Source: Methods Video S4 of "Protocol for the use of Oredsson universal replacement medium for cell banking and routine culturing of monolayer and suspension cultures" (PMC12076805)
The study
The authors give protocols for thawing, culturing and freezing cells in OUR medium, an open-formula medium free of animal-derived products, and try them on two adherent lines (VERO, A549) and two suspension lines (THP-1, Jurkat).

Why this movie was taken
Cells are usually looked at only at single time points, so cultures were followed for days by time-lapse. Here the cells are A549 human lung cancer cells, an adherent line (the caption prints "A540", apparently a typing error). The human serum albumin in the medium is recombinant (Recombumin) instead of purified from blood; a separate movie uses the blood-derived form. Single panel, phase contrast, 10X objective on an M3 holographic microscope; no stain or fluorescent marker is mentioned. One image every 10 min for 88 h, by the caption. No clock or scale bar is visible in the two frames seen; seeding density for this movie is not given.

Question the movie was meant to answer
How do the cells behave over several days in this version of the medium, in shape, movement, division and number?

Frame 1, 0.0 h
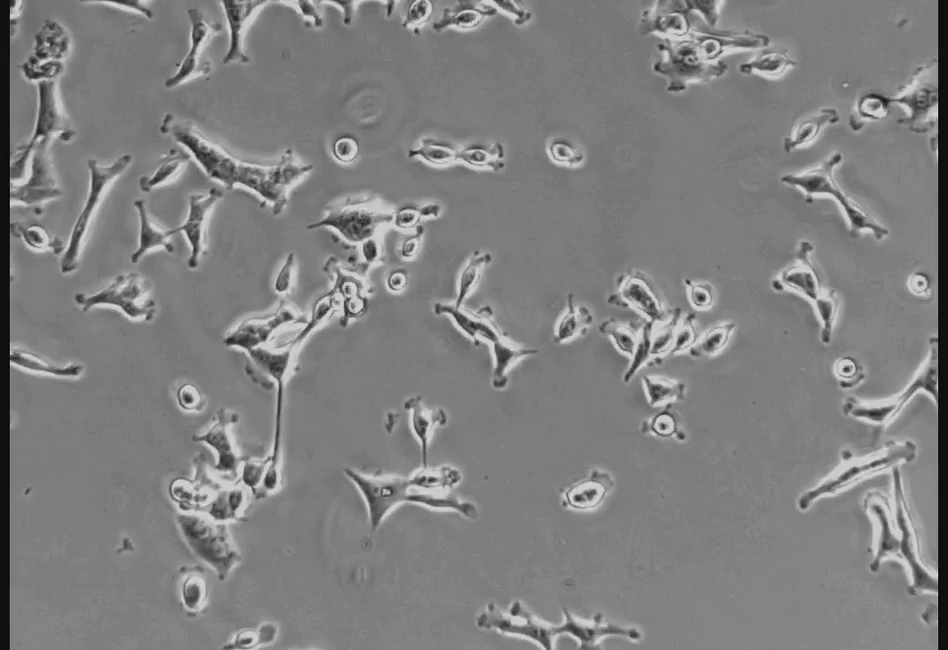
A549 cells are lung adenocarcinoma cells with some features of alveolar type II cells. They grip the substrate through integrins, crawl by actin-driven protrusion, and round up to divide. Their KRAS mutation, known from other work, favours proliferation, but they still need nutrients, growth factors and a surface to hold. Serum normally supplies adhesion proteins; the published recipe for this defined medium instead adds human fibronectin, vitronectin, laminin and collagen directly, with fibronectin given at seeding (PMC10912720, PMC10313884), to which the cells can add their own matrix. Albumin mainly carries lipids and other ligands and buffers oxidants, so the recombinant form, without blood-derived contaminants, tests whether attachment, migration and division can be sustained for days.

At the start, the culture is attached but sparse, with ample free substrate and only small clusters rather than an epithelial sheet. Many cells are already polarised into spindles or multipolar shapes with broad, ruffled-looking ends, suggesting active protrusion. One cell reaches a neighbouring cluster through a long thin process, probably a stretched tail or a persistent contact. A few large, flat cells lie among much smaller ones. Rounded, phase-bright cells may be in mitosis, weakly attached or dying, and the close pair of similar cells could be recent daughters; one frame cannot decide. A coarsely granular body at one cell's end may be a dying cell.

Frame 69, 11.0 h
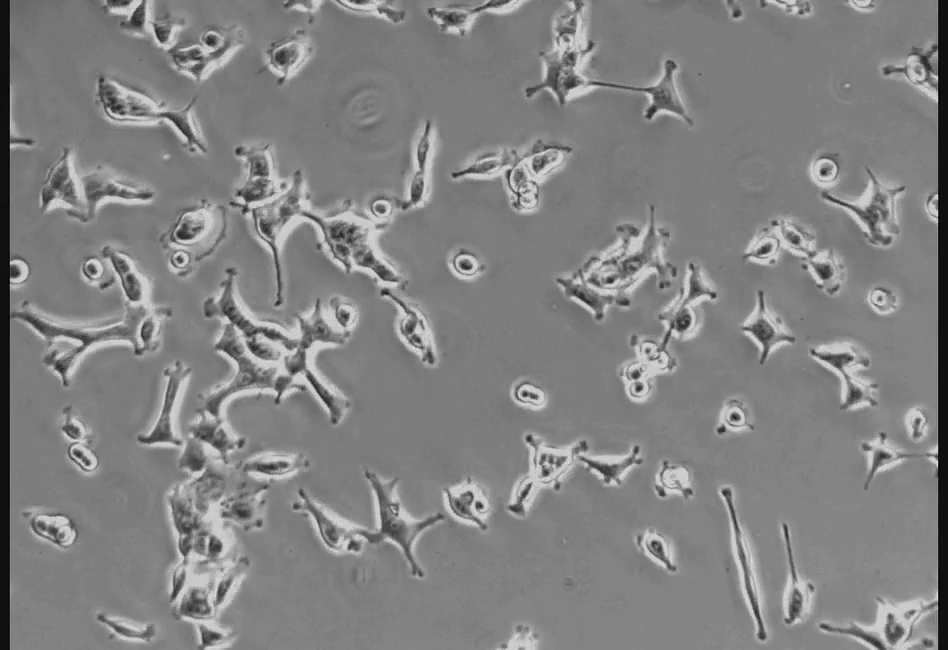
The A549 cells are migrating and remodelling their contacts rather than settling into a sheet. The long process joining two clusters is lost within the first few hours, so a stretched tail or transient contact fits better than a stable bridge. Its neighbours form a continuous chain, then separate by about 9 h into an upper group and a branched lower one. Such reversible contact probably reflects integrin-based traction competing with modest cadherin adhesion; A549 cells are known to be partly mesenchymal. New thin tails show that rear detachment still lags behind advancing fronts.

Division is probably under way too: several isolated phase-bright cells are now oval with two dark bodies, as expected for late mitosis or cytokinesis. Cell number appears modestly higher, although migration across the field edges also contributes. Rounded cells persist throughout, but they are not accumulating as they would in widespread detachment. So far, the recombinant-albumin medium supports adhesion and motility, with much substrate still free.

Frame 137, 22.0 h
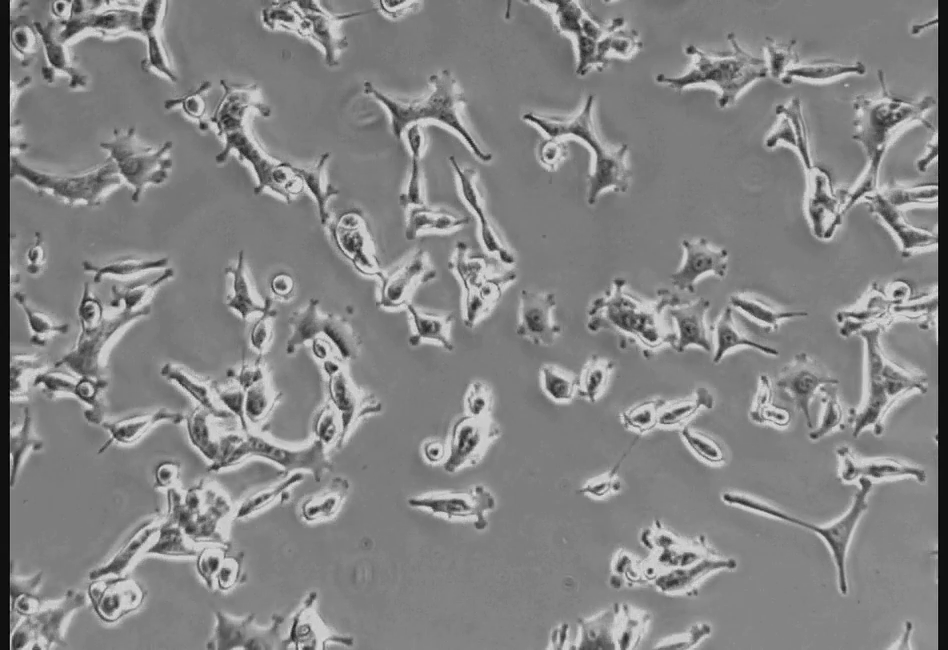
The A549 population keeps growing while its groups exchange members, so proliferation and dispersal are proceeding together. More spread cells occupy the substrate, and close pairs recur. Probably many are daughters, though some may be chance meetings. Isolated round cells are fewer than at 11 h, which argues against progressive detachment and fits mitotic cells, or late attachers, respreading.

The dense cluster loosens into chains and an arc around bare substrate. At its flank, one cell remains joined by a thin process that lengthens until about 18 h; by 20 h the connection is shorter and thicker, so some contacts apparently bear tension and recoil rather than simply breaking. Nearby, a cell spreads a broad fan-like lamella from about 17 h, slips free of its partner by about 18.3 h and crawls roughly two cell lengths over bare substrate with the fan leading; the fan narrows only at about 20 h. A single, probably Arp2/3-driven, front can therefore last some three hours and carry a cell away from its group.

Coexisting spindles, branched cells and broad fans show that polarity is held in some cells and reset in others. Cell contact has not yet stabilised an epithelial sheet, and free space still permits migration.

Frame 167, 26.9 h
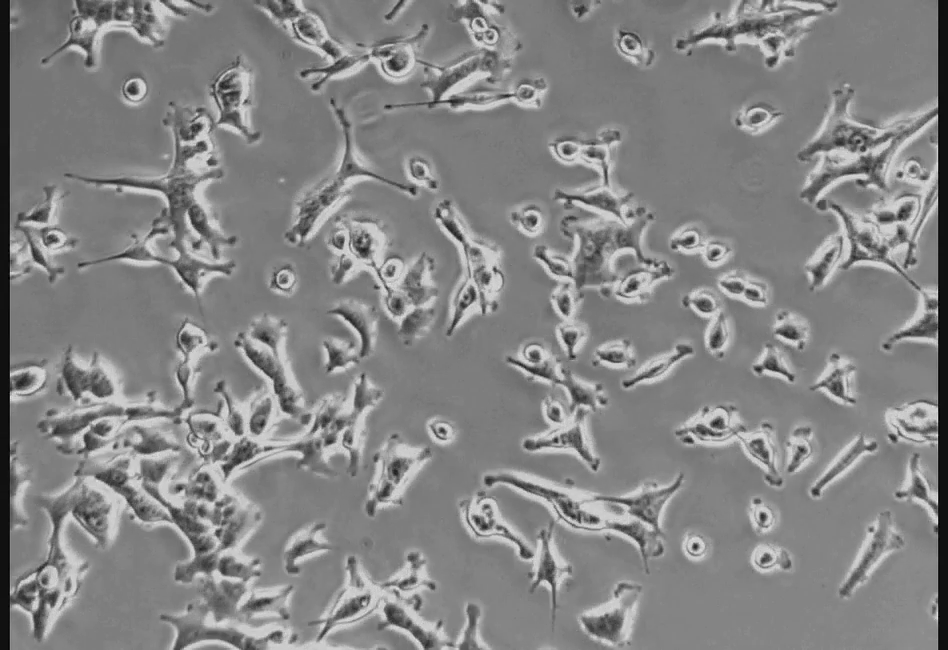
The A549 cells are now merging as well as dispersing. The compact cluster and the neighbouring arc stay separated by bare substrate until about 25 h, then join; by 26.9 h the cluster has flattened into a larger, irregular network. Probably cell-substrate traction is overcoming the cluster's cohesion as new contacts form, though the outline is still not that of a smooth epithelial sheet.

Several small, bright doublets appear among the scattered cells on the other side of the field, and small cells are more numerous there, supporting recent divisions. However, a round cell above the arc stays round for nearly five hours, too long for a typical mitosis; it is more likely delayed, poorly attached or unhealthy.

Polarity also varies in persistence: a three-armed cell becomes a simple spindle by 26 h, while a crescent-shaped cell beside the arc keeps its form from about 23 h but hardly advances, so a broad edge alone does not ensure migration.

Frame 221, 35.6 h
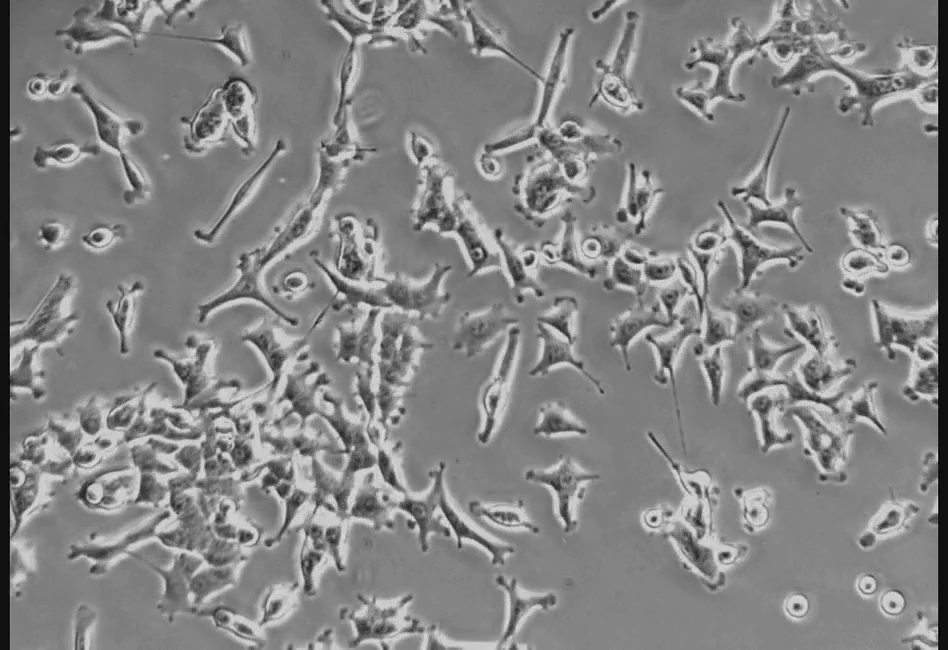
The A549 population is condensing from scattered cells into connected colonies faster than dispersal undoes them. The many small, separate cells noted at 26.9 h, probably recent daughters, first ring bare substrate at 28.3 h, then gather into a loose band. The dense cluster fills in further, and by 35.6 h chained cells extend from it toward the upper group. Division and inward migration probably both contribute, with random crawling leading to captures by cadherin contacts. The persistent gaps and ragged margins still argue against a sealed epithelial barrier.

Contacts remain under load: a thick bridge between the band and a lower clump at 34.1 h has thinned to a fine strand by 35.6 h. Nearby, a linked group separates over the same interval, leaving a lone spindle.

A round cell still occupies the site above the former arc; if it is the same one, mitosis is now very unlikely. Another, near the opposite edge, stays round from about 31 h, but round cells are not accumulating broadly.

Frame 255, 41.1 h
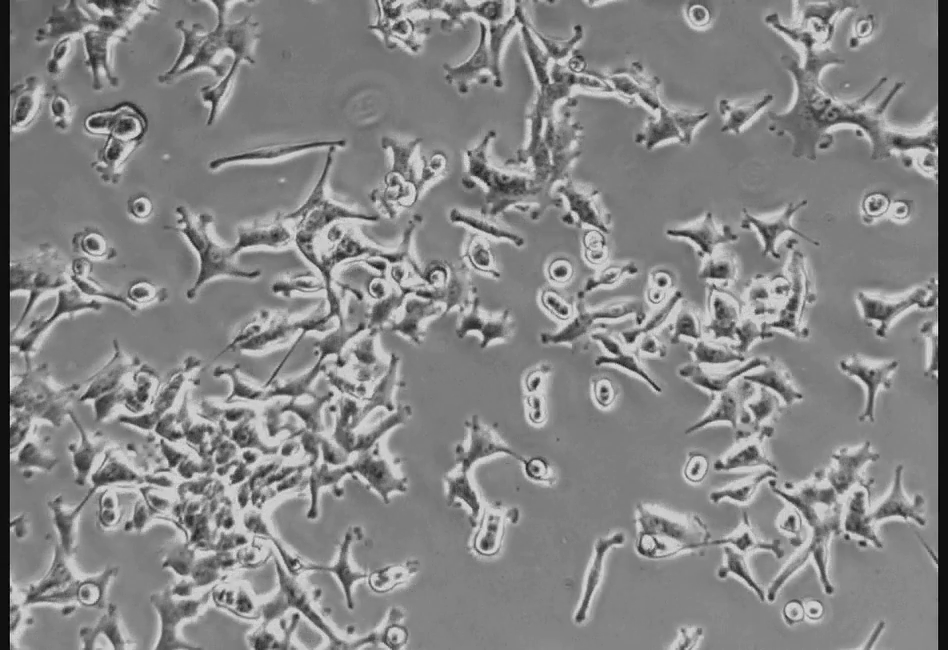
The A549 cells now give their clearest evidence of division. A flat, star-shaped cell between the colonies keeps its form until 39.6 h, starts to draw in at 39.8 h, is round by 40.0 h and shows two bodies by 40.4 h; the pair is still bright and joined at 41.1 h. Rounding and cleavage within about an hour fit cortical contraction in mitosis followed by cytokinesis, with integrin-based respreading still to come. A round neighbour also becomes two bodies between 40.0 and 40.3 h, and several other bright doublets appear, so many of the extra round cells are probably dividing. A round body carried on a flat cell just below them, by contrast, stays single throughout.

The long-lived round cell above the former arc elongates by about 39.5–41 h; if it is the same cell, it was more likely slow to spread than dying.

Condensation was only local: chains nearly bridged the colonies at 36.6–37.4 h, then parted, widening the bare gap. Meanwhile, the dense cluster packs into smaller cell profiles, probably through proliferation and contraction together. Cadherin contacts hold colonies, but traction and mitotic rounding may still break the bridges.

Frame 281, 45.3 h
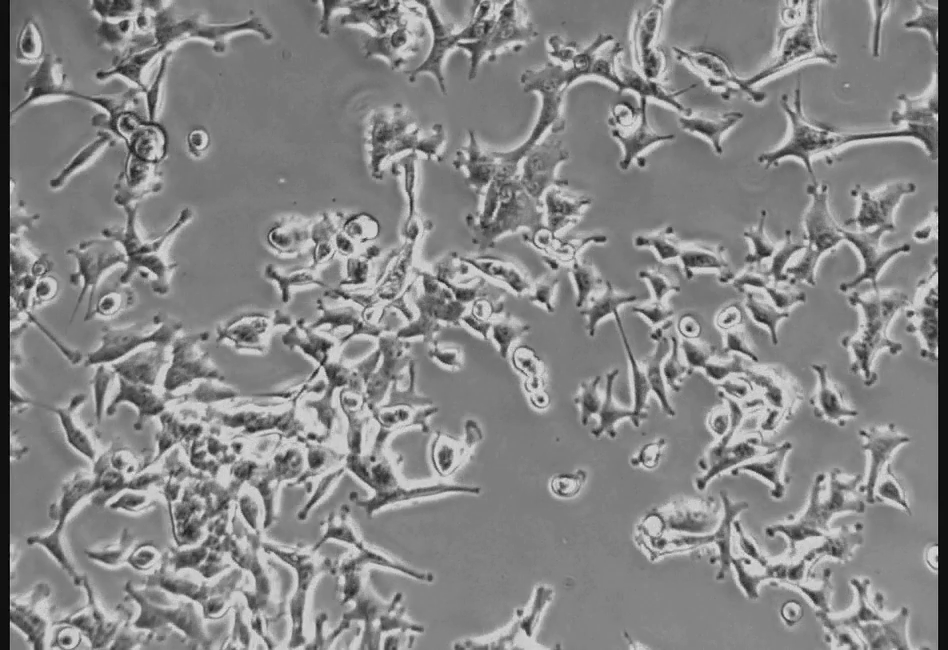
The A549 colonies are reconnecting: growth and recruitment now outpace the separation seen at 41.1 h. The flat, linked cells in the bare gap draw in to the dense colony's flank by about 43 h, leaving behind the round cell they had been tethered to. A spindle extends from the middle colony at 43.8 h and joins the upper group by 45.3 h, while small polygonal cells form a near-continuous chain toward the opposite colony. Protrusion and traction probably build these links, with cadherin contacts holding them.

Many of the isolated round cells and doublets at 41.1 h have given way to small spread cells, supporting division followed by integrin-based respreading, though lineages are hard to follow in the crowd.

Not every round cell is a normal mitosis. The abandoned one stays mostly rounded for four hours; two bodies at 44.6 h hint at late division without proving it. A large granular cell with a bright, vacuole-like region barely moves and is probably stressed or degenerating. Such cells remain a minority.

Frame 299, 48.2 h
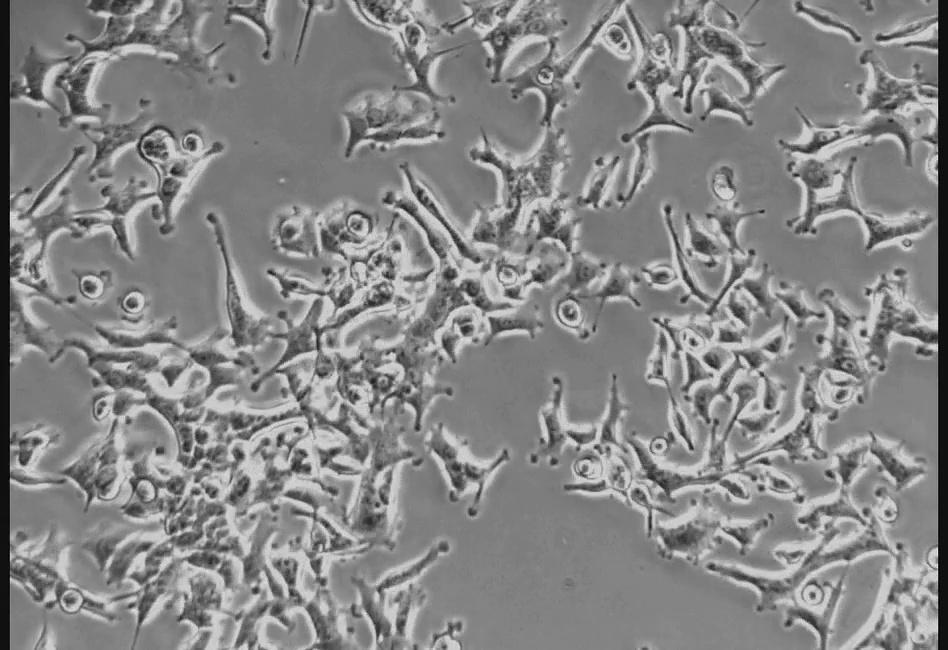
The A549 cells build and break contacts faster than they consolidate them, even as they fill the substrate at the fastest pace so far: cells cover roughly 57% of it at 45.3 h and 63% at 48.2 h. Respreading after the recent divisions probably contributes most. In the bare gap, a string of phase-bright bodies respreads within about 1.5 h, probably as late-mitotic daughters regaining integrin adhesion. By 47.2 h these cells link the dense colony, through a cell on its flank, to the opposite group. By 47.7 h the bridge has parted, leaving the flank cell detached from both; actomyosin tension probably exceeded its young cadherin contacts. The fan-shaped cell likewise loses its spindle link to the colony by 46.3 h, yet stays spread, so contact is not needed for adhesion.

Small cells in the opposite colony meanwhile gather into a tighter network.

The granular, vacuolated cell I called probably degenerating appears to flatten and respread by 48.2 h, so its stress was likely reversible. The abandoned round cell alternates between one visible body and two, perhaps a loosely attached, tumbling daughter pair, and ends up beside the opposite group still rounded.

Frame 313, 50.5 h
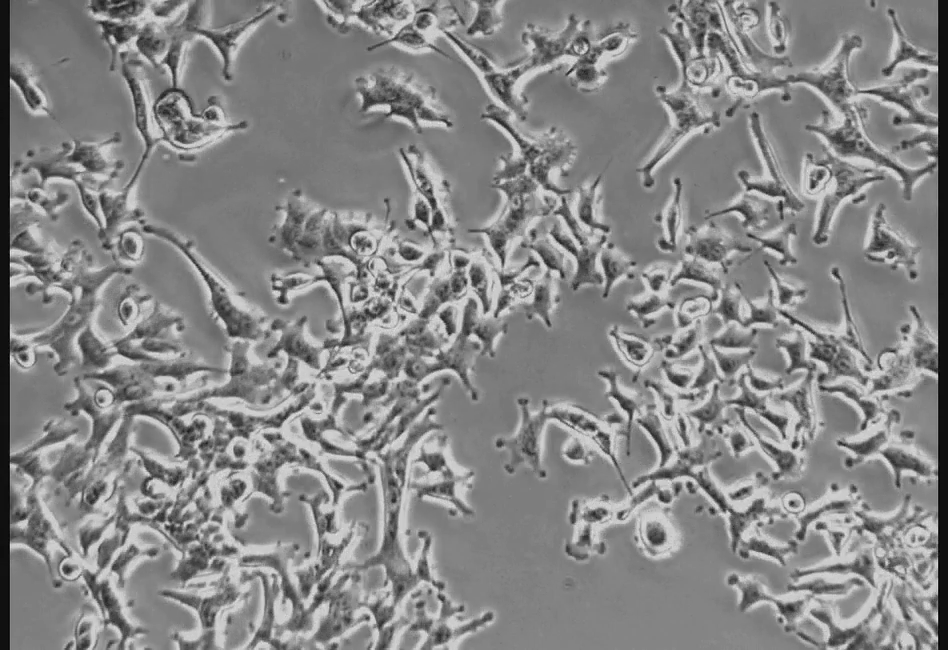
The A549 colonies are gaining cells while their edges keep reworking contacts. In the opposite colony, a rounded cell becomes two-lobed by 48.5 h, as expected for cytokinesis; a doublet stays there, still bright, to 50.5 h. If it is the same pair, its respreading is slow. Another round pair nearby elongates by about 50.1 h, so daughters probably regain integrin adhesion at different rates.

Below this colony, a broad, flat cell draws in its margin by 49.3 h and appears as a large, haloed round cell at 50.5 h. Mitotic entry is likely, but detachment is possible until it divides.

The flank cell isolated at 47.7 h rejoins the dense colony by about 50 h, so bridge rupture was reversible. A long spindle on that colony swings to meet the peripheral group by 50.5 h, while another, stretched between colonies at 49.7 h, shortens. Traction therefore both makes and breaks links, leaving the sheet open.

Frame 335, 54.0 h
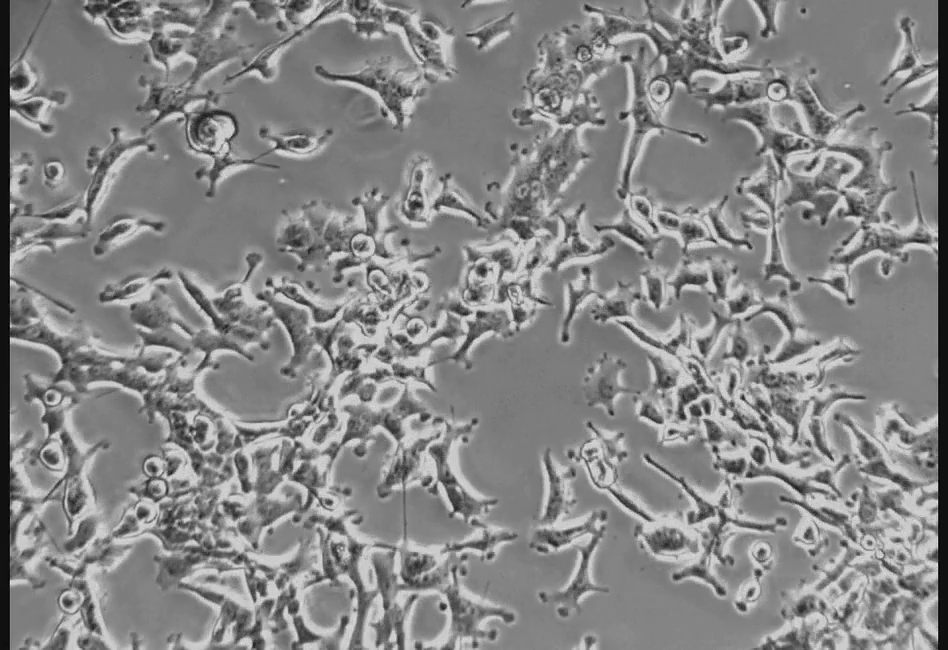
The opposite colony of A549 cells is condensing again. Its loose network of small polygonal cells packs by 54 h into a dense diagonal band, widening the bare space toward the group above. Contraction and cadherin contacts probably draw cells inward faster than division fills the vacated substrate.

The large haloed cell below it stays rounded at 51.1 h, then loses its halo and respreads, apparently still as one cell. My reading of mitotic entry is therefore weakened: reversible rounding or an aborted division fits better, although a daughter lost in the crowd is possible. Bright two-lobed cells continue to appear in this colony, so division probably proceeds elsewhere.

Contacts differ in durability. The long spindle releases the peripheral group by 51.1 h, and a thick strap in the dense colony gives way to a fine tether by 52.2 h. The bridge to the upper group instead survives and broadens as its cells flatten, perhaps because wider adhesion spreads the tension.

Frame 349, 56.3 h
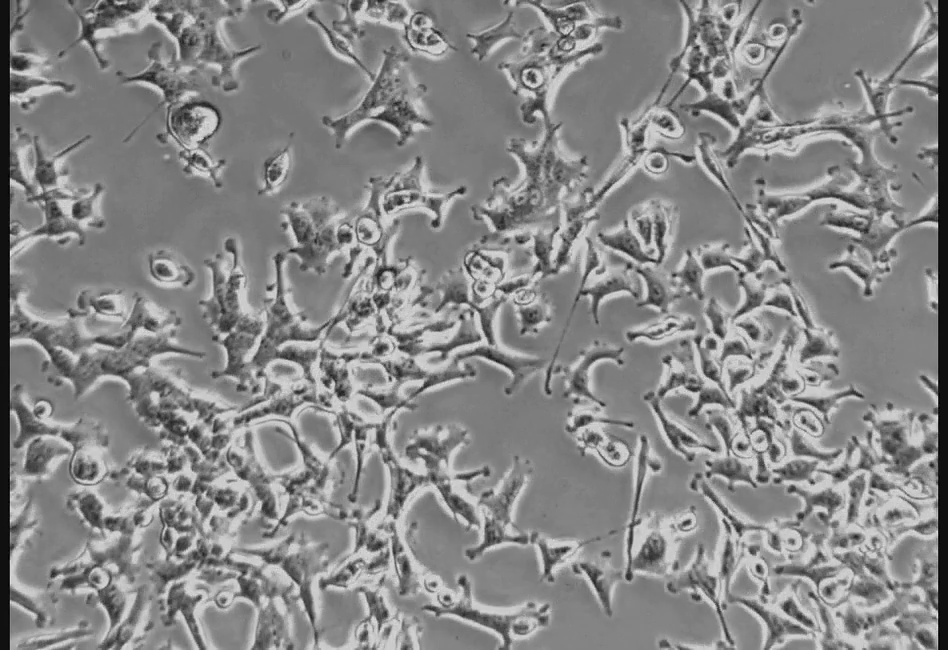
The dense colony of A549 cells is opening from within while its cells stay joined, so tension is reshaping the network rather than sealing it. A small gap between cells at 54.8 h widens steadily, and by 56.3 h it and a neighbouring gap form polygonal windows bordered by narrow, nearly straight cells. That geometry suggests actomyosin tension between cadherin contacts and substrate anchors; simple crawling apart may contribute. The larger bay above narrows as cells extend across it, then opens outward by 56 h when the cells on its far side lose their link.

Round cells on this colony's flank take different courses. One carries a dark band at 55.0–55.3 h and is two-lobed by 55.6 h, as expected for a metaphase plate followed by cytokinesis. Two others lose their bright outline by 56.3 h without a clear split, probably respreading, while a third is still round.

The opposite colony's condensation does not last: its diagonal band loosens into a broader network, and slender cells reconnect it to the group above. The bridge I described as broadening now narrows to a neck, so flattening did not secure it.

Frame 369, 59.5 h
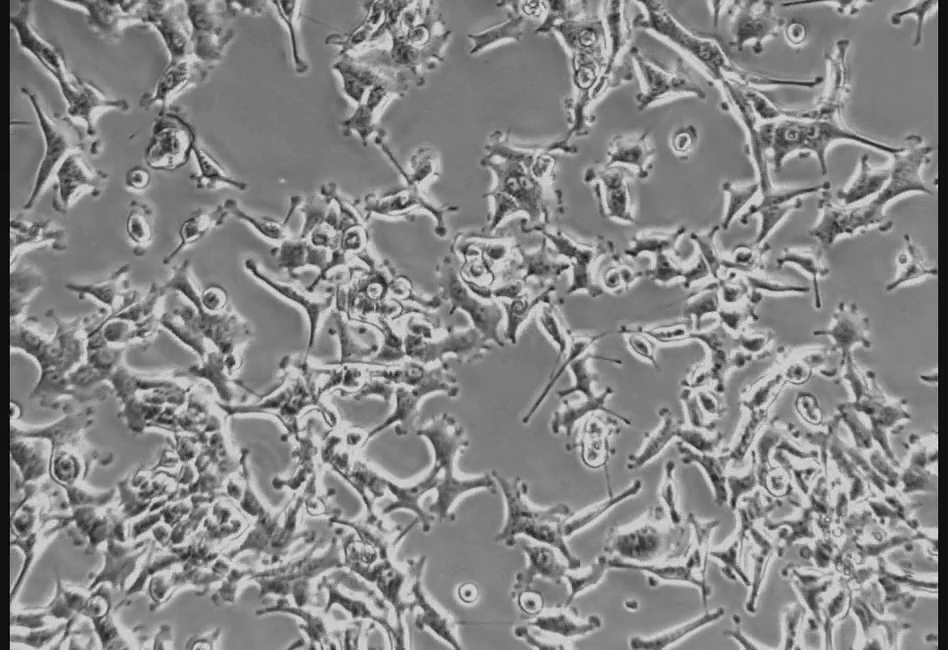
The A549 cells keep dividing while they rebuild the network, so growth still has not sealed the sheet. On the upper side of the opposite colony, a round cell at 57.9 h shows two bodies by 58.4 h, as expected for cytokinesis; the pair remains bright to 59.5 h. A chain of round cells deeper in this colony is most prominent around 57–58 h, then gives way largely to spread, often elongated cells. Probably many were dividing and regained integrin adhesion.

The dense colony's polygonal windows are no longer recognisable by 57.4 h, so that tension-bearing frame was short-lived. Cells nearer the fan-shaped cell enclose a round bay by 58.4 h, which reopens by 59.5 h. Crawling and contraction probably alternate in control.

In the bare gap, a vacuolated, lobed body stays bright throughout, tethered to a neighbouring spindle by a fine thread. Such persistence argues against ordinary mitosis and favours stress or failed spreading; other round cells respread around it, so the failure looks local.

